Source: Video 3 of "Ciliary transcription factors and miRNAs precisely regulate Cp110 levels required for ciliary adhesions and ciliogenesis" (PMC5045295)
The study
The authors use Xenopus laevis embryos, whose epidermis contains multiciliated cells bearing many motile cilia, to test what Cp110 does in cilia formation and function. They lower Cp110 with an injected antisense morpholino (cp110MO).

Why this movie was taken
It lets cilia be watched directly in living, anaesthetised embryos at about stage 32 (the methods say stage 30). Embryos were injected with gfp-cfap20, which labels ciliary axonemes (white). Each panel is a single horizontal optical section through the ciliary tuft of a multiciliated cell, seen from above, by resonant-scanning confocal microscopy. Left: uninjected control (uninj. ctrl.). Middle and right: two cp110MO examples; the words printed at their tops are the authors' own grading, not a measurement. Images were taken at 30 frames per second and one in three kept, so frames are about 0.1 s apart and the 100 frames cover about 10 s, played at real speed. No scale bar is given.

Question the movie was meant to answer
How do the cilia move in each panel, and in which directions, with and without Cp110 knockdown?

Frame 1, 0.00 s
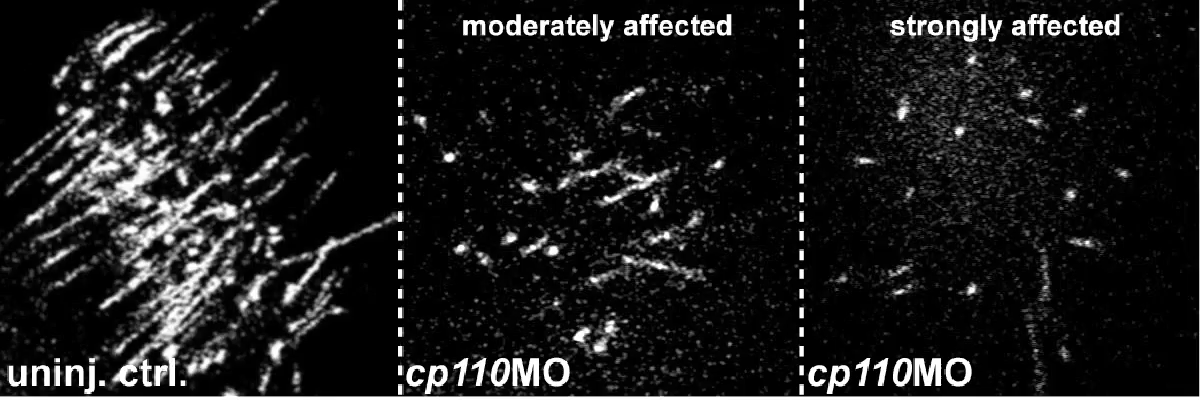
Each panel looks down on one epidermal multiciliated cell, which normally carries a hundred or more motile cilia, each built on a basal body docked at the apical surface. In such cells dynein arms slide the axonemal doublets to bend the cilium, and basal bodies anchored in apical actin with a shared polarity make the strokes drive fluid one way across the skin. GFP-Cfap20 marks the axonemes but not the basal bodies. Cp110 is a centriole distal-end protein, best known from other cells as a cap that must leave before an axoneme grows; in mice it is also needed to anchor basal bodies to the membrane (PMC4909859). The experiment asks what losing it does to cilia and their beat.

The control cell bears a dense tuft, its axonemes mostly lying along one shared diagonal axis, as expected if basal bodies are co-aligned. Dots among the streaks are probably axonemes crossing the optical section steeply. The moderately affected morphant shows far fewer axonemes, at more varied angles; the strongly affected one shows about seventeen scattered dots and short segments plus a long, faint streak that may be two cilia end to end. This suggests ciliary loss and disorder, although one section misses cilia outside its plane, so neither number nor length is settled. A diffuse haze among the strongly affected cell's dots is probably label in the cell body just below, so this section may cut its cilia near their bases. A single frame cannot show beating or stroke direction.

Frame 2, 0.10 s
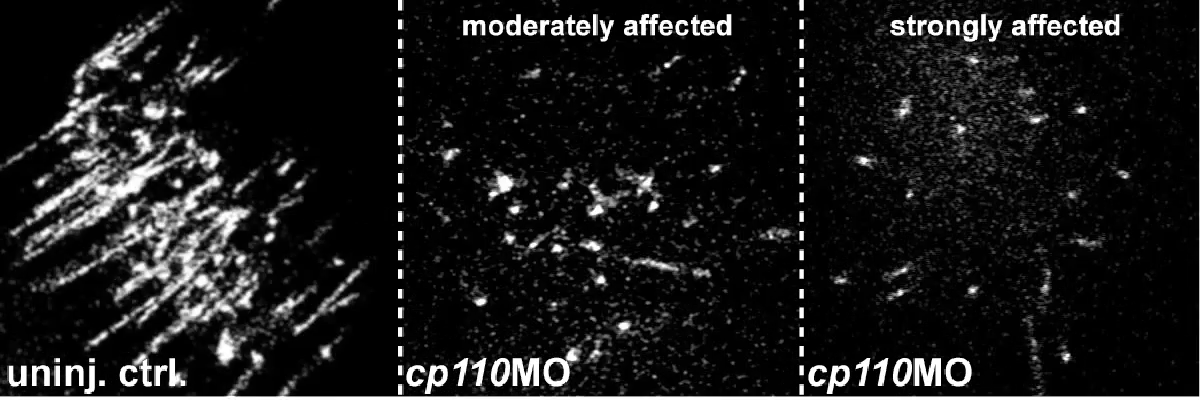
Dynein-driven beating is evident in the control cell: within 0.1 s most axonemes on the tuft's flanks have been replaced or repositioned, yet the new streaks still lie near the same diagonal axis. Some spots through the tuft's centre stay put; these are probably the upright proximal shafts of cilia whose outer parts swing. The cilia are therefore bending back and forth in nearly shared planes, as expected of co-oriented basal bodies. Epidermal cilia in *Xenopus* typically beat at roughly 10-30 Hz, so a whole stroke or more probably fits between frames, and neither beat frequency nor effective-stroke direction can be read here.

The moderately affected cell also has motile cilia: several oblique axonemes have left the plane and new spots appear, while one long segment and a few spots persist. Its longer axonemes so far lie roughly near one shallow axis, less tightly than in the control.

In the strongly affected cell, nearly all spots and the long faint axoneme stay almost in place, with only slight changes in shape or brightness. These cilia are probably immotile or barely moving; alternatively, some spots are proximal shafts that move little while their tips beat outside the section.

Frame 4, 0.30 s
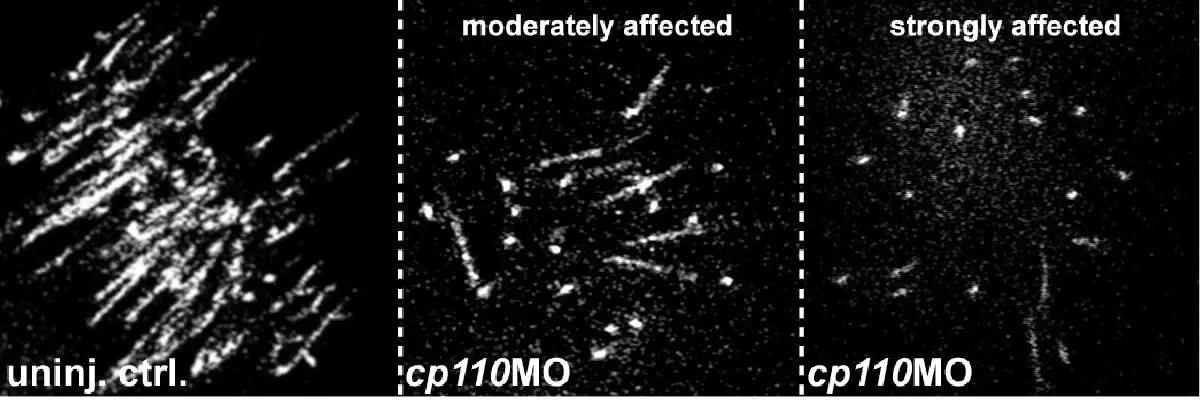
The control cell keeps beating along a shared axis: its flank axonemes are rearranged in each frame but stay near that diagonal. On one flank, many cilia cross the section as short spots at 0.20 s, then several lie as longer streaks at 0.30 s. Neighbours could be at similar stroke phases, as hydrodynamic coupling would produce, but in so dense a tuft several cilia can lie flat together by chance, and the sampling is too coarse to show a travelling wave.

In the moderately affected cell, several long axonemes swing into the plane by 0.30 s, so this cell builds more long, motile cilia than the earlier sections suggested. Several of them roughly share a shallow axis, while two at the edges point in clearly different directions. Alignment thus looks partial, perhaps because basal bodies are unevenly oriented or anchored; one axoneme below the centre barely moves throughout.

In the strongly affected cell, almost every axoneme holds its place. One spot becomes a short streak, indicating at most a small tilt, active or passive, which favours near-immotility.

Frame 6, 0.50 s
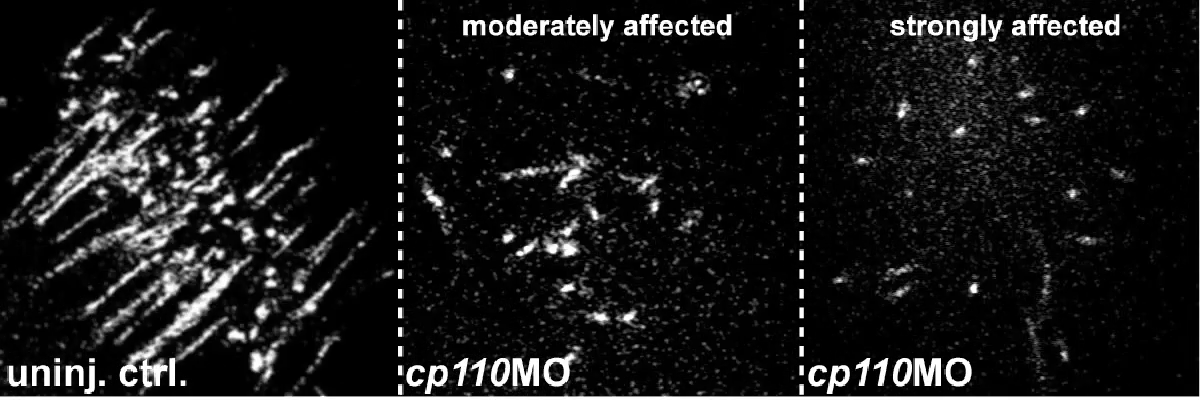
The control cell's cilia are at different stroke stages in different parts of the tuft. At 0.40 s long axonemes fill the tuft's centre while those at its lower end are mostly short and patchy; by 0.50 s the lower end carries long parallel axonemes, and steep, spot-like ones form a band through the middle, some of them probably upright shafts that are always there. Neighbours share an axis, but whether they also share stroke timing cannot be told from two frames.

In the moderately affected cell, the axoneme below the centre that had barely moved lies flat again at 0.40 s, splayed at a shallow angle from another long one above the centre, and is gone by 0.50 s. It is therefore motile, and its earlier stillness was probably repeated sampling of one stroke stage. The steep axoneme at one edge shifts outward and shortens over two steps, off the others' axis. It may beat slowly, or undersampling may make fast beating look slow.

The strongly affected cell's axonemes still hold position after 0.5 s. Fast beating that happened to match the frame interval is unlikely to freeze them all, so near-immotility remains the better reading, possibly from defective axonemes or basal bodies.

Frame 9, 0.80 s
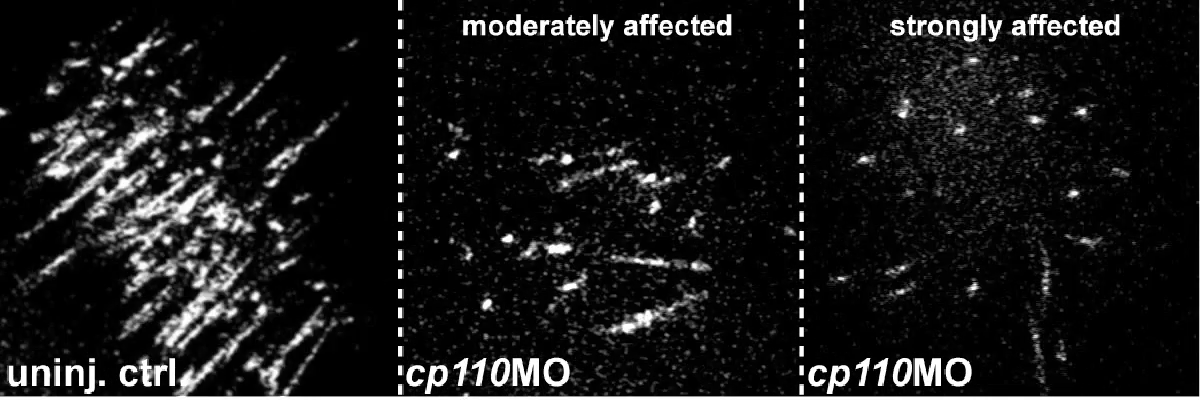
The moderately affected cell keeps beating with loosely aligned strokes. Long axonemes enter and leave its section from step to step, mostly near one shallow axis but tilting to either side of it, whereas control axonemes stay closely parallel. Uneven basal body orientation or anchoring could cause this, as could sparse cilia lacking neighbours to guide their stroke. The steep edge axoneme is still extended at 0.60 s, then gives way to spots by 0.70 s, so that cilium is probably motile despite its different axis. About six spots hold position throughout: they may be stalled cilia or, as in the control's centre, upright proximal shafts that move little while their tips swing.

The control tuft again reshuffles which axonemes lie flat or steep, around its shared axis. The strongly affected cell's axonemes, including the long faint one, stay in place apart from small changes in shape and brightness. Such a cell would probably drive little flow, though no flow is measured here.

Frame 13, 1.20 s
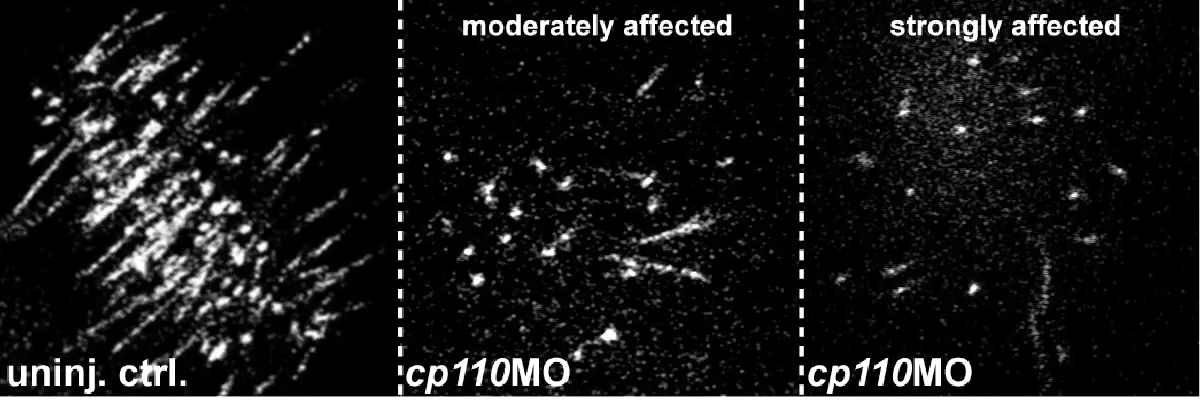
The moderately affected cell's cilia are motile but bend in differing planes. By 0.90 s most of its long axonemes have given way to spots; at 1.00 s a faint, oblique one reaches well beyond the tuft's edge; and at 1.20 s two long neighbours splay apart by roughly 30°, with a third, steeper one beyond them. Such divergence between close neighbours suits uneven basal body orientation or loose anchoring, though cilia caught at different stroke stages could add to it. One shallow axoneme recurs in nearly the same place at 1.00, 1.10 and 1.20 s but is missing there at 0.90 s, so it probably beats and returns rather than being stalled.

The control tuft passes from mostly long, flat axonemes at 1.00-1.10 s to many steep, spot-like ones along one flank at 1.20 s, again around its shared axis.

In the strongly affected cell, axonemes hold position; slight wavering of the long one and blurring of one spot could be passive.

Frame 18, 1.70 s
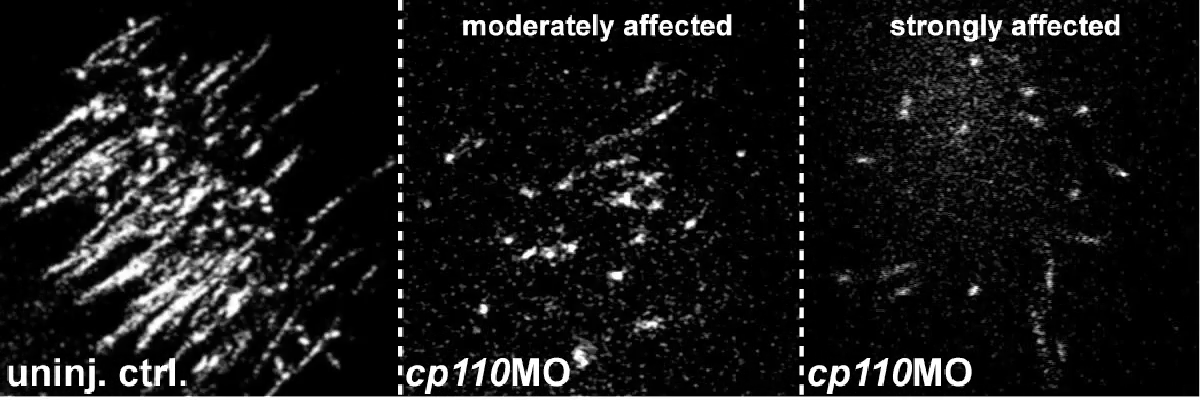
Neighbouring cilia of the moderately affected cell differ in timing as well as in stroke plane. The upper of its two splayed axonemes lies nearly flat in the section at 1.20, 1.40 and 1.60 s but is missing or displaced at 1.30, 1.50 and 1.70 s. Such every-other-frame return would suit a beat near 15 or 25 Hz, though slower rates near 5 Hz fit too and three repeats are few. Its lower neighbour does not alternate with it: it lies flat at its own angle in every frame from 1.20 to 1.60 s and is gone only at 1.70 s, so the two are not locked in phase as sampled. The reproducible divergence strengthens differing stroke planes, probably from uneven basal body orientation or anchoring, over a chance mix of stroke stages.

In the control cell, axonemes are mostly short and patchy at 1.30 s; from 1.40 s many lie long and parallel along one flank, with individual streaks still changing. The shared stroke axis holds throughout.

The strongly affected cell's axonemes keep their positions. One spot lengthens into a short streak that varies between frames, indicating slight tilting at most, active or passive.

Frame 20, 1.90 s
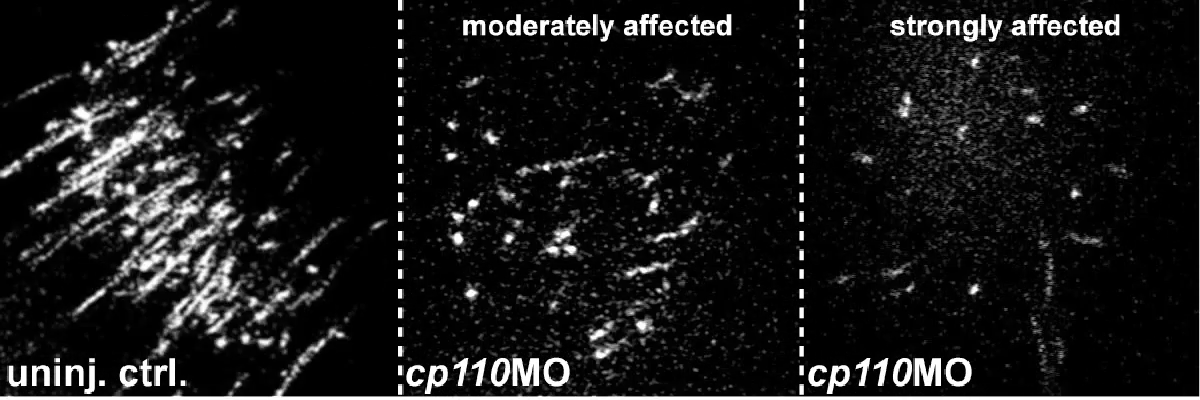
The moderately affected cell has motile cilia that bend almost at right angles to one another. A long axoneme lies steeply along one edge of its tuft at 1.80 s, across the shallow axis of a cilium extended near the tuft's centre, and is replaced by spots at 1.90 s. It may be the steep edge cilium seen earlier. Several curved segments appear at another edge at 1.80 s, while by 1.90 s a different set of shallow axonemes lies in the section. So wide a difference is hard to explain by stroke stage alone and favours misoriented or loosely anchored basal bodies. A central cluster of spots stays put from 1.80 to 1.90 s, perhaps proximal shafts.

The control tuft's flanks reshuffle at each step, while spots through its centre hold their places, as upright proximal shafts of beating cilia would. Orientation turns gradually, by roughly 10-15° from one end to the other, but close neighbours remain nearly parallel.

The strongly affected cell's axonemes still hold position, some only dimming, so near-immotility stands.

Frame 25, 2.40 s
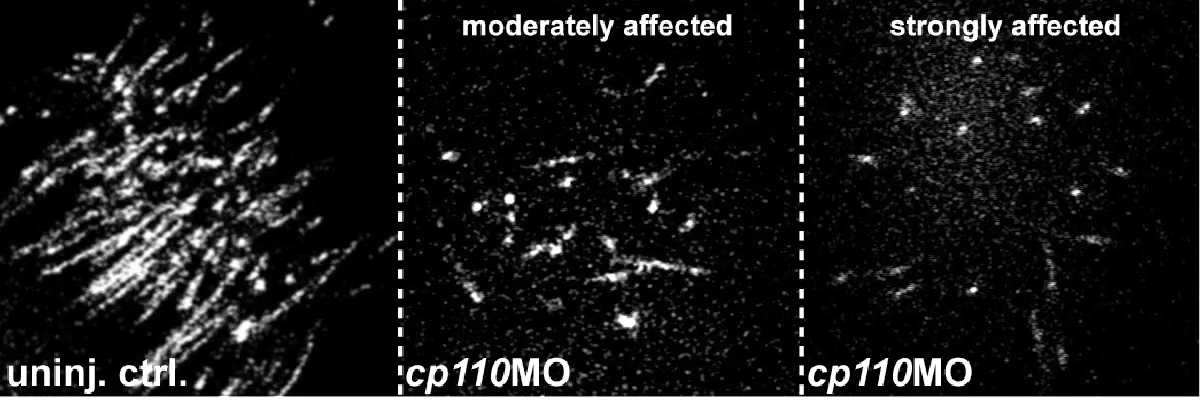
The strongly affected cell's cilia remain anchored in place, and its long faint axoneme resolves into two. An inner strand near the cell and an outer strand lying beside its far end are both clear at 2.20 s, with a short bright piece next to the outer one that continues the inner strand's line. They are probably two neighbouring cilia, the inner one partly out of the section, and neither moves between 2.20 and 2.40 s beyond the cell's slow shared drift. No stroke-like sweep appears, so near-immotility stands.

The moderately affected cell keeps beating in differing planes. One long axoneme lies flat at 2.10, 2.30 and 2.40 s but not at 2.20 s, and at 2.30 s it diverges from a neighbour tilted the opposite way, again suggesting uneven basal body orientation. A steep edge axoneme also recurs as a short piece, at 2.10, 2.20 and 2.40 s.

In the control cell, one flank goes from patchy at 2.10 s to many long, parallel axonemes by 2.30-2.40 s. Their common axis is clear; a common stroke timing is possible but not shown by one such change.

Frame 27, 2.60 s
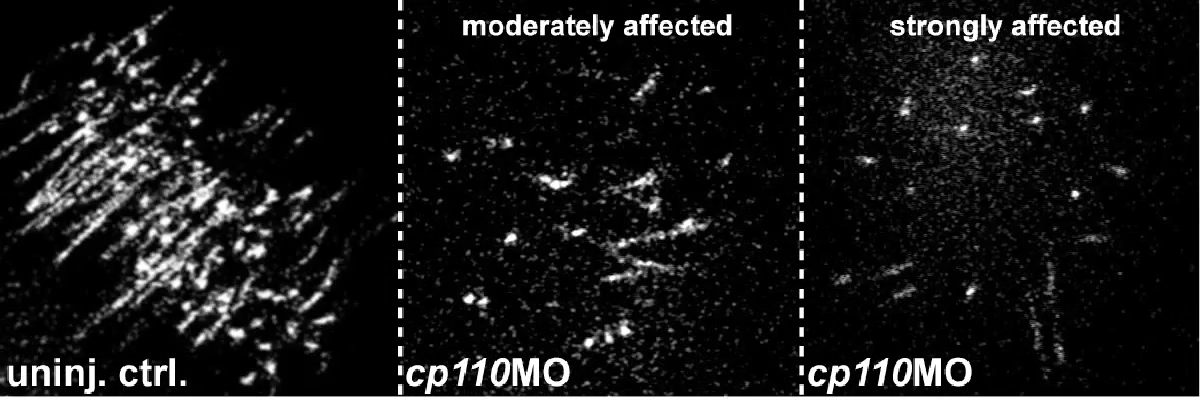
The control cell's cilia keep beating on a shared axis, and the part of the tuft where many lie flat changes place. Long parallel axonemes fill the lower-central flank at 2.40 s but lie toward the upper flank by 2.60 s, when the lower end is mostly short segments and spots. This could be a metachronal wave, but chance coincidence of independently sampled cilia could look the same, and undersampling could create or reverse any apparent direction.

The moderately affected cell extends more axonemes at 2.50 s, including an oblique one at the tuft's lower edge that becomes a row of spots by 2.60 s. Two splayed neighbours stay extended in both frames, with a third, shorter axoneme just below them tilted like the upper. If the upper is the cilium I called rhythmic, its every-other-frame return does not hold, so its beat rate is unknown; the divergent stroke axes remain.

The strongly affected cell's axonemes hold position. Its two faint strands keep nearly the same spacing at 2.40 and 2.60 s, as two adjacent, nearly immotile cilia would.

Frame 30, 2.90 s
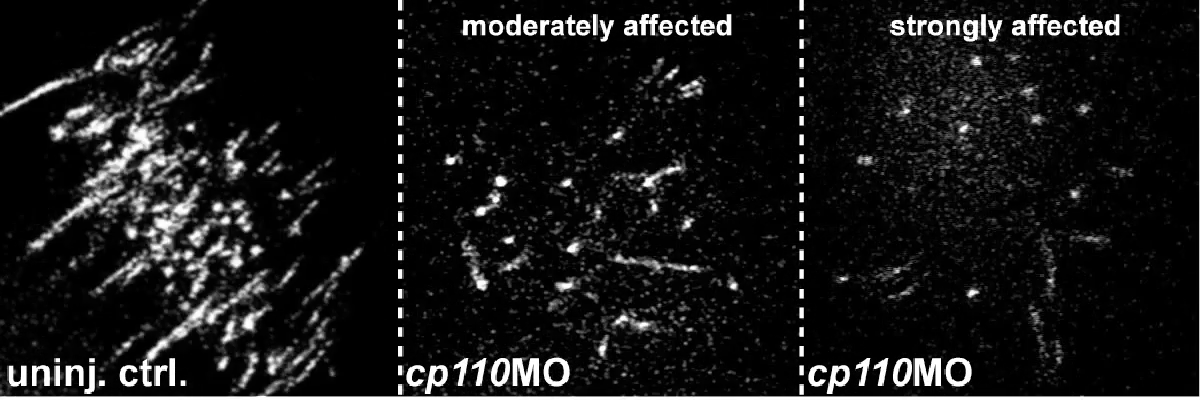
The control cell's long, flat axonemes again change place around an unchanged shared axis. They cover much of one flank at 2.70 s. By 2.90 s the tuft's centre is mostly steep, spot-like axonemes, while long ones lie at its lower end and a few at its upper end. The main shift since 2.60 s is therefore opposite to the earlier one, which weakens any wave read from these undersampled frames; the alignment of neighbours remains, but their timing is unproven.

The moderately affected cell keeps beating in differing planes. Its steep edge axoneme appears at 2.70 s, is absent from that place at 2.80 s and returns at 2.90 s, when a long central axoneme lies at a large angle to it. This recurrence again favours misoriented or loosely anchored basal bodies, though neither is labelled.

The strongly affected cell's axonemes hold position, and its two faint strands keep their spacing, supporting two nearly immotile cilia. One spot is elongated until 2.80 s and compact again at 2.90 s, a slight tilt at most.

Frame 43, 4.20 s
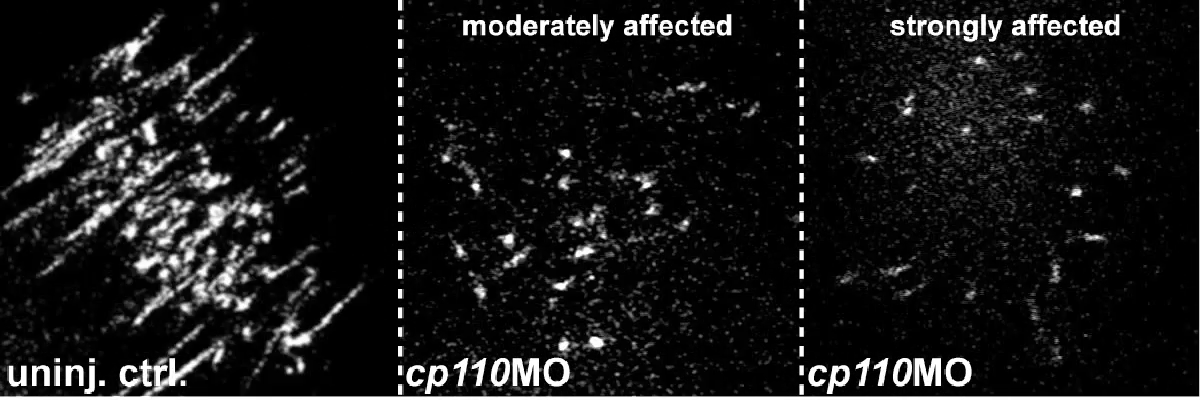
The moderately affected cell keeps its motile cilia beating in differing planes. Its long central axoneme is out of the section at 3.10 s but back in nearly the same place at 3.30 s, beside a neighbour at another angle. Curved segments near the centre at 3.10 and 3.60 s join spots that never move, so they are as likely to be an axoneme lined up with neighbours' shafts as single bent cilia. At 3.80 and 4.20 s mostly spots and short pieces remain, probably a sampling of stroke stages rather than loss of motility, since spots still rearrange. One edge spot comes and goes, present at 3.10, 3.30, 3.60 and 4.00 s but missing at 3.00, 3.20, 3.50 and 4.10-4.20 s, so it marks a beating cilium rather than a stalled one.

The control cell's flat-lying axonemes change location throughout, spreading across the centre at 3.80 s, with neighbours still nearly parallel.

The strongly affected cell's axonemes stay in place over 1.3 s. The upper faint strand looks shorter at 4.20 s, perhaps from slight tilt or weak signal, with no sweep.

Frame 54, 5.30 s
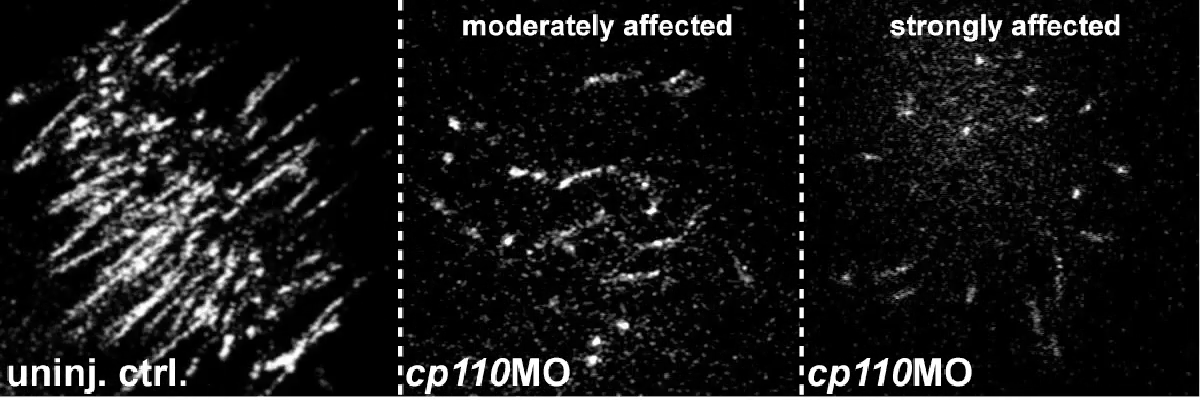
The moderately affected cell has cilia that are still beating, so the many spots at 4.20 s were a passing sampling of stroke stages and not a stop. By 4.40 s one long axoneme lies at a shallow angle above the tuft's centre while another at the edge lies steeply, almost at right angles to it. The empty section at 4.50 s is one missing image, and the same cilia are back at 4.60 s. The long axoneme below the centre returns at 4.80 and 5.00 s, and by 5.30 s many segments lie in the section, including an arched one near the centre. That arch runs between two spots that never move, so it is probably an axoneme lined up between two shafts, though a bent cilium is possible. Divergent bending planes keep pointing to misoriented or loosely anchored basal bodies.

In the control cell, cilia along the lower flank go from mostly short segments at 4.20 s to long, closely parallel axonemes at 5.30 s.

The strongly affected cell's spots hold position. Its upper faint strand regains length by 4.60 s, so its shortening was reversible, and since the start it has crept sideways by about its own width relative to the spots, too slowly for a stroke. Two short segments tilt slightly by 5.30 s, without a sweep.

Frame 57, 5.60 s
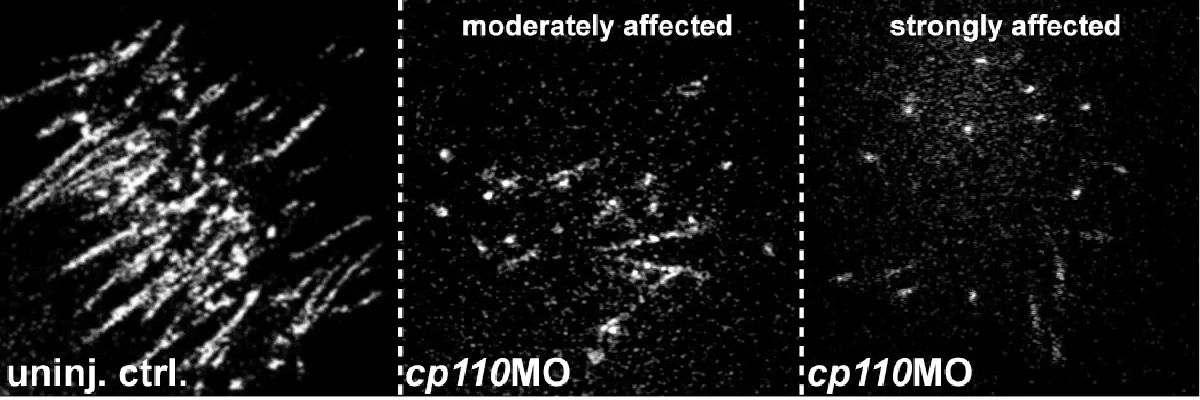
The moderately affected cell has neighbouring cilia that differ in stroke timing as well as in bending plane. Three axonemes below the tuft's centre recur at their own angles. At 5.40 s only the lowest lies flat; at 5.50 s the middle one, tilted the other way, lies across its outer end; by 5.60 s the uppermost is extended too, splaying from almost the same point as the middle one. They are therefore probably separate cilia that are not locked in phase, as might happen where sparse, misaligned cilia couple weakly through the fluid, though undersampling limits this. The arched segment is gone by 5.40 s while the spots at its two ends remain, which fits a chance line-up of cilia better than a permanently curved axoneme.

In the control cell, flat-lying cilia include a set of long, gently curved, nearly parallel axonemes on the upper flank by 5.60 s, so close neighbours remain aligned.

The strongly affected cell's axonemes hold position; one short segment shrinks to a spot, a slight tilt at most, and both faint strands persist.

